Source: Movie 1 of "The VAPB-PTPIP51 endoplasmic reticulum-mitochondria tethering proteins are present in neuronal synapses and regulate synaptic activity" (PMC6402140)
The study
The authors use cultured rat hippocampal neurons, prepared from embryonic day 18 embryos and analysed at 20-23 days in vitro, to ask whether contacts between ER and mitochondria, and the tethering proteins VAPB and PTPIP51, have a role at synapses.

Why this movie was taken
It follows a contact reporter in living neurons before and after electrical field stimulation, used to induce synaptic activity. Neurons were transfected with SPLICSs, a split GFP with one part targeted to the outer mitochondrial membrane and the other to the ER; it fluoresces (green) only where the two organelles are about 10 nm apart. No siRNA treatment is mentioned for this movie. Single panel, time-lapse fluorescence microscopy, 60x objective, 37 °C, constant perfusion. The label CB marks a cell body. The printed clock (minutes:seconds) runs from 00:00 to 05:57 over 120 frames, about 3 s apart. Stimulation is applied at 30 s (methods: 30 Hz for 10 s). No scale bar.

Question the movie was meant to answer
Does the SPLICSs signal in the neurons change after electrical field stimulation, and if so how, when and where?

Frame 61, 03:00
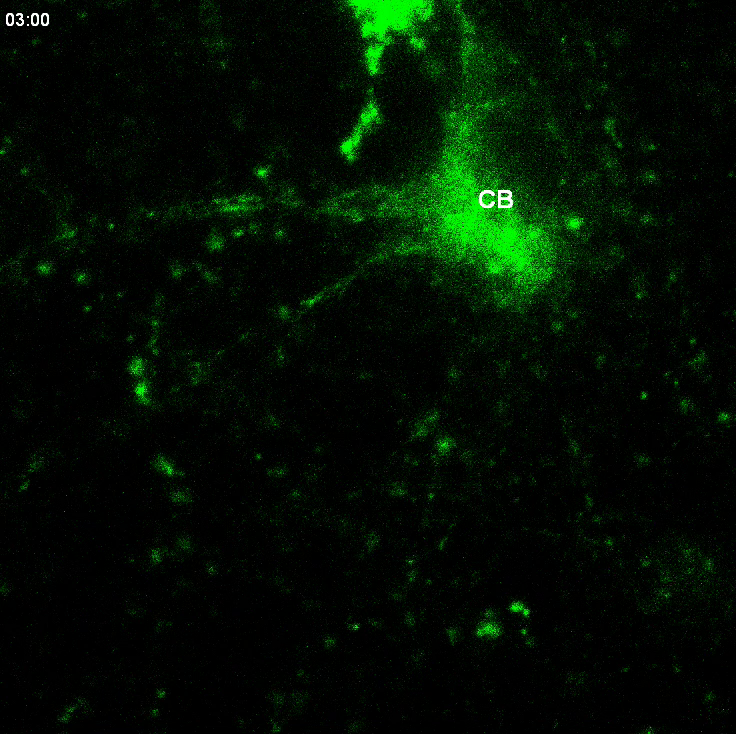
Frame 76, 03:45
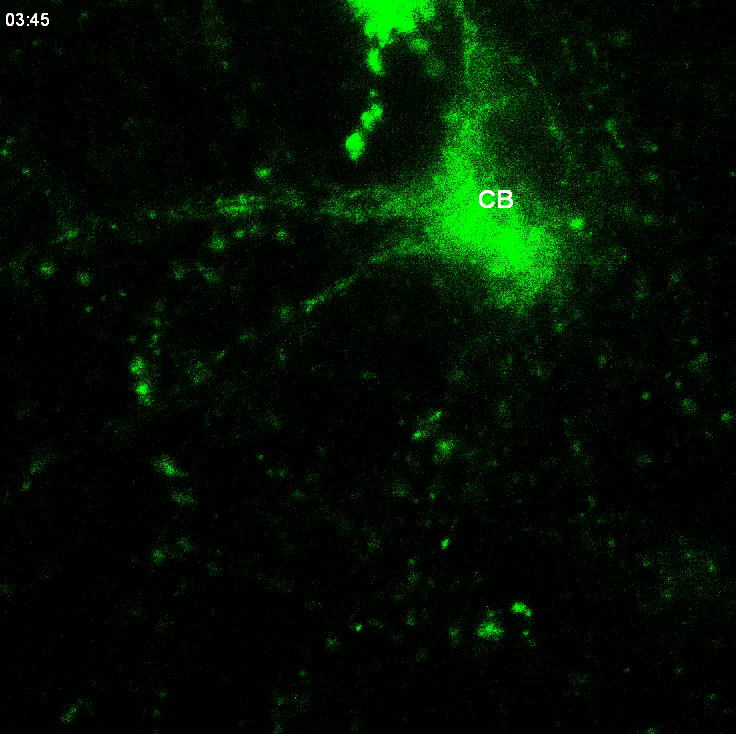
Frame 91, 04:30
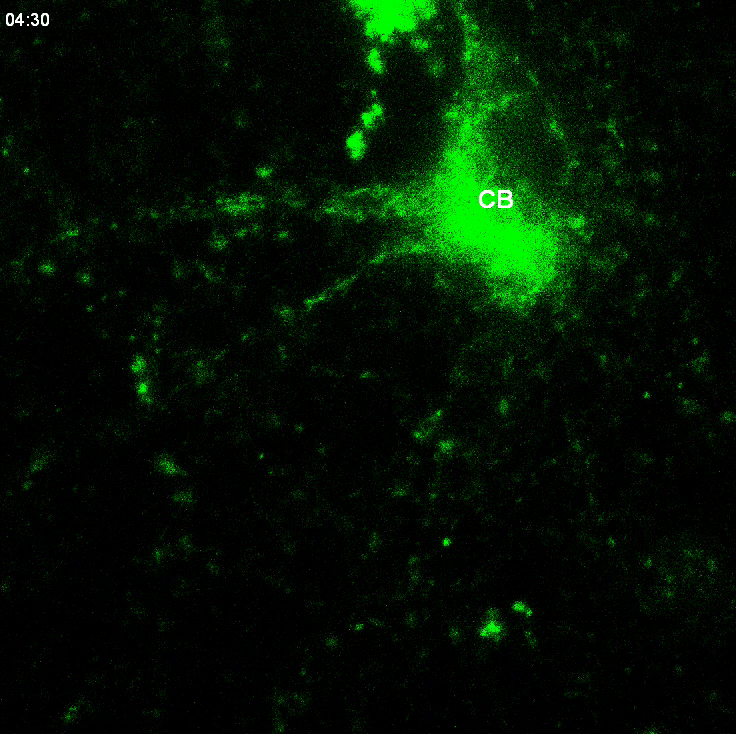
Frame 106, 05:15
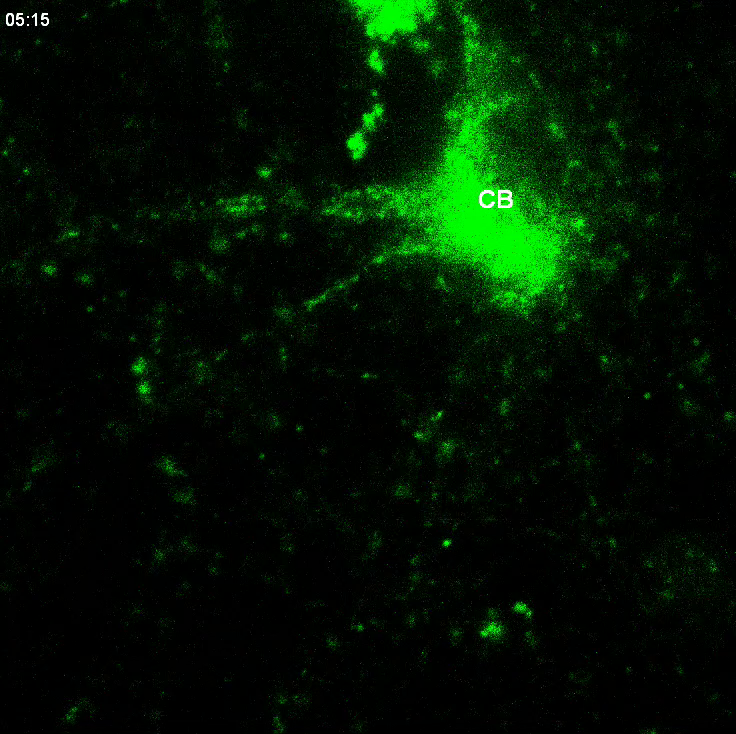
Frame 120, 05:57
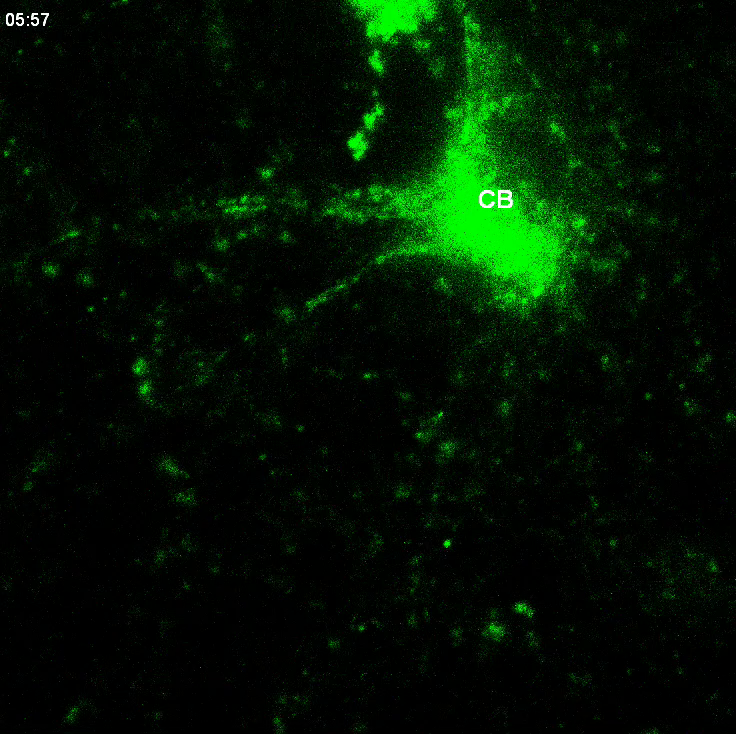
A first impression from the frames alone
Elongated contact segments become beads after intensification and then stop changing. The frames show bright segments at 03:00 narrowing from about 03:12 into separate rounded beads by about 03:42, and the pattern then persists to the end. The shape change follows the steep signal gain, and intensity stops rising when beading is complete. This order would fit dense contacts preceding mitochondrial constriction or rounding, since ER contacts mark division sites in other cells. Calcium-dependent swelling, light damage or beading of the process itself are alternatives. It is a one-step change, without progressive fragmentation or recovery.

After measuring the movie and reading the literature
One neuron branch's contact signal breaks into beads
After electrical stimulation, a smooth band of organelle-contact signal in one branch of one neuron brightened and drew together into separate blobs, while most other elongated signals in the same view kept their shape; the cause was not tested.

The tests that would identify the cause cannot be run here: there is no mitochondrial, ER or cytosolic marker, and no unstimulated cell at equal light dose. What follows is a description of one process in one cell.

The reporter glows where ER and mitochondria lie about 10 nm apart. In a branch of the upper cell a smooth faint band brightens after stimulation and ends as separate blobs. The neck between the two lower blobs equals its neighbours until frame 44 (0.96-1.00) and reaches 0.51 in frames 81-90. It loses absolute signal while the flanking blobs hold theirs. Blurring the late image enough to hide the neck makes it about twice as wide as the early band, so refocusing alone does not explain it.

It is not a general behaviour of the field. Following every elongated object that the detector found, 1 of 15 split, this one, and 2 of 15 shortened; the reversed control gave 3 of 15. A second strand, picked by eye, also parts by about 02:48, but it was not a single continuous band beforehand. In Movie 2, 0 of 3 elongated objects split; 3 of 3 shortened, though shortening also occurs in the controls.

The first reader's order is wrong. The first neck appears at about 02:12, during the steep rise; brightness flattens by 03:15-03:30; the neck deepens after that and later partly refills. The largest gap was present at frame 1, and the blobs dim afterwards. The timing therefore gives no support to dense contacts preceding constriction, and the neck is where contact signal is lost. I put contact-led division at about 6%.

Organelle compaction (mitochondrial rounding or ER beading, about 45%) and beading of the whole process or injury of this cell (about 35%) remain and cannot be told apart with one channel. The first fits published ER fragmentation and mitochondrial rounding after glutamate or NMDA within minutes. The second fits confinement to one process, blobs wider than the early band, and a lumpy soma edge. Against both, the stimulus was brief, and the paper's own calcium recordings in axons return towards baseline within 60 s, before beading starts here.

The paper reports brightening only; Fig 2c shows streaks turning into dots, unremarked. PMC11816953, the nearest paper opened, already reports shape change of this reporter with NMDA, but with bright spots disappearing. What is left is a single example of brightening with beading after field stimulation: a new case of a known kind, of modest interest.

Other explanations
(a) Beading/blebbing of the whole process, or injury of the upper cell, about 35%. For: confined to one process; blobs are 18-19 px wide against a 13-14 px early band; the soma edge becomes lumpy and a faint round body appears; NMDA blebbing starts at about 4 min. Against: NMDA data put organelle change before blebbing. Needs a cytosolic fill; cannot be run here.
(b) Contact-led mitochondrial constriction (first reader), about 6%. For: ER marks division sites in other cells (established knowledge). Against: the neck is where contact signal is lost; necking starts during the rise; blobs are much wider than small puncta; no mitochondrial outline. Drp1 overexpression left short-range SPLICS counts unchanged (PMC5988678). Needs a matrix marker and Drp1 inhibition; cannot be run here.
(c) Focus, tilt or display change, about 6%. Against: blur test fails. Residual: a local height change plus wide-field blur.
(d) Other, about 8%: separate contact clusters brightening at fixed places. Against: absolute neck loss.
Light damage could drive the leading explanation or (a). Fig 2b shows stable mean intensity unstimulated, no shape data.

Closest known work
Nearest, PMC11816953 (opened): rat hippocampal neurons, NMDA bath at 20-22 C; mitochondria round, ER becomes dotted, dendrites bleb at about 4 min; short-range SPLICS with mito-mCherry changes circularity and particle size falls. Same: rapid change of shape of the contact reporter. Differs: NMDA, and bright contact spots tend to disappear. Left as new: beading together with brightening after brief field stimulation, in 1 process.
PMC2668765 (opened): glutamate/NMDA ER fission in 1-10 min, before dendrite change; luminal ER marker, no contact reporter.
PMC6062868 (opened in part): stimulation-induced, calcium-dependent swelling of somatic mitochondria, by EM.
PMC5988678 (opened in part): SPLICS design and poor reversibility.
PMC12502544 (abstract only): lasting dendritic beading after seizure-like activity.
PMC6402140: source (opened).

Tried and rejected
Claim that compaction is general among processes: rejected by the blind count, 1 of 15 split. Pre-stimulation control had only 4 elongated objects over under 90 s, part of it after stimulation, with 0 of 4 changed; too few to use. Late control (93-104 to 109-120): 2 of 14 'split', both faint objects. The detector merged or missed the second strand, so it is not exhaustive. Axial unevenness along straight lines on the CB neuron's branches: left branch 0.43-0.58 with no steady trend, lower-left too dim; the measure hardly registers the known case (0.21-0.24 to 0.28), so it is uninformative. Moment-based lengths in Movie 2 contaminated by neighbours, replaced in a check. Object A in Movie 2 had no consistent course. Searches for contact-reporter beading after field stimulation found none in titles and openings.

